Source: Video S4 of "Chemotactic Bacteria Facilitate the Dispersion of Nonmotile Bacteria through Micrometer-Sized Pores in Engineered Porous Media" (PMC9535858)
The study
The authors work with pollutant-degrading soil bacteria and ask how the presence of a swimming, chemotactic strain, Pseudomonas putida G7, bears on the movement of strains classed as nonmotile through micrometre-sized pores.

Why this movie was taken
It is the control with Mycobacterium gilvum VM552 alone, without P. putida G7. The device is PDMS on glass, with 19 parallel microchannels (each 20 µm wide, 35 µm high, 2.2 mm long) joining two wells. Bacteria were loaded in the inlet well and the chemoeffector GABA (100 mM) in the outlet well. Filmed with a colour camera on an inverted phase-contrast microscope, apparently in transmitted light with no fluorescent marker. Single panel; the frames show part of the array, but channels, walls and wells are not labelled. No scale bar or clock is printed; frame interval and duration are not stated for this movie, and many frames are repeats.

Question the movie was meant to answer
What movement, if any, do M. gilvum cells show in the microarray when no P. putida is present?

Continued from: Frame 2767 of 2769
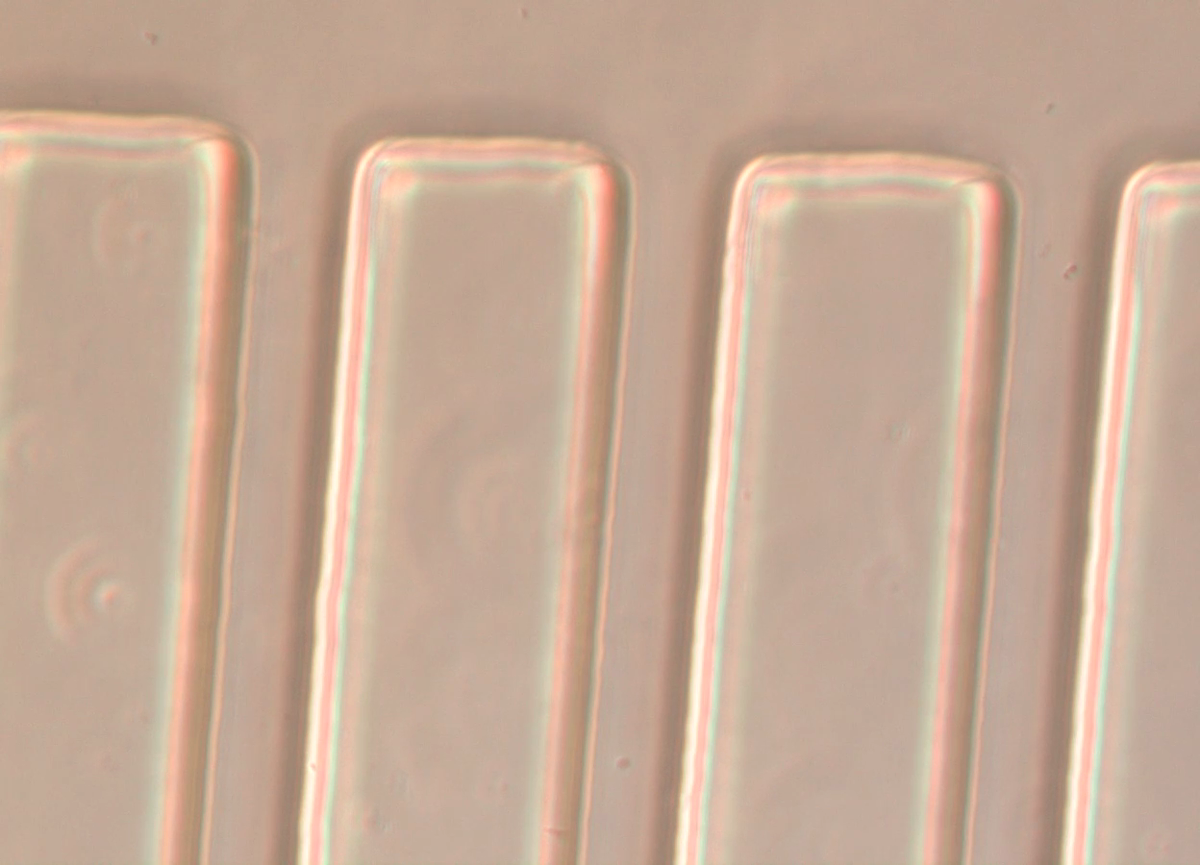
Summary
*Mycobacterium gilvum* VM552 should be moved only by Brownian collisions, settling or liquid flow, because mycobacteria lack organelles for active movement (PMC9445300), and its waxy envelope favours sticking to surfaces. GABA diffusing from the outlet should form a gradient, but the cell has no known means of swimming up it. Times are frame numbers only, since the interval is unknown.

The pores stayed almost empty, but not everything in them was still. In the pore two along from the one with the mouth speck, a blurred mid-pore spot moved about 17 µm deeper and left the view near frame 640. A small body beside that pore's wall moved about 35 µm deeper over the whole movie, at a slow and nearly steady pace. A rod in the shared space turned freely and wandered without net progress until about frame 1363, then drifted toward the pores and ended about 12 µm from its start. A second, blurred body came into the shared space near frame 780 and crept about 20 µm toward the end of a block. Specks near one pore mouth and in the neighbouring pore held position throughout, as attached cells or debris would. Distances are judged against the 20 µm pore width, to within about a fifth.

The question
Partly answered. Without *P. putida*, the loose bodies show Brownian jiggling and turning plus slow drift, all in one direction, toward and down the pores. The wall body's travel (compare frames 401, 1363 and 2767) is far more than its random wandering would give, so diffusion alone does not explain it. Weak flow is the likeliest cause. I saw no swimming run, no accumulation, and no entry into a pore from the shared space.

That fits a nonmotile strain, but the evidence is thin. No body is confirmed as *M. gilvum*, the well shown is unidentified, few particles are present and the real duration is unknown. This control is therefore not a test in still liquid: flow-borne movement must be subtracted before crediting a swimmer. This movie alone cannot show that adding *P. putida* would change movement.

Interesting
1. A slow stream probably runs through at least one pore. Four separate bodies drift the same way, and in one pore the mid-pore spot moves nearly twice as fast as the wall body, as flow in a narrow channel predicts. A small difference in liquid level or evaporation could drive it. Particle movement in the GABA gradient itself is an alternative, since solute gradients can move colloids even without net charge (PMC11194826). Confidence is moderate for the drift being passive, low for its driver. Inert beads, swapped wells and a GABA-free device would test it.

2. The rod moves as a passive body should. Its small steps are about 1.6 times larger in mean square along its long axis than across it, in line with the extra drag a rod feels when pushed sideways, and it never makes a run. Confidence is moderate. Beads or killed cells of the same size should behave alike.

3. Cells may differ in attachment. The rod wanders while the mouth speck stays put, with one end shifting by a few tenths of a micrometre near frame 770. This could reflect envelope hydrophobicity, or compare a cell with debris. Confidence is moderate for the contrast, low for its cause. A viability stain plus tracking on surfactant-treated surfaces would test it.

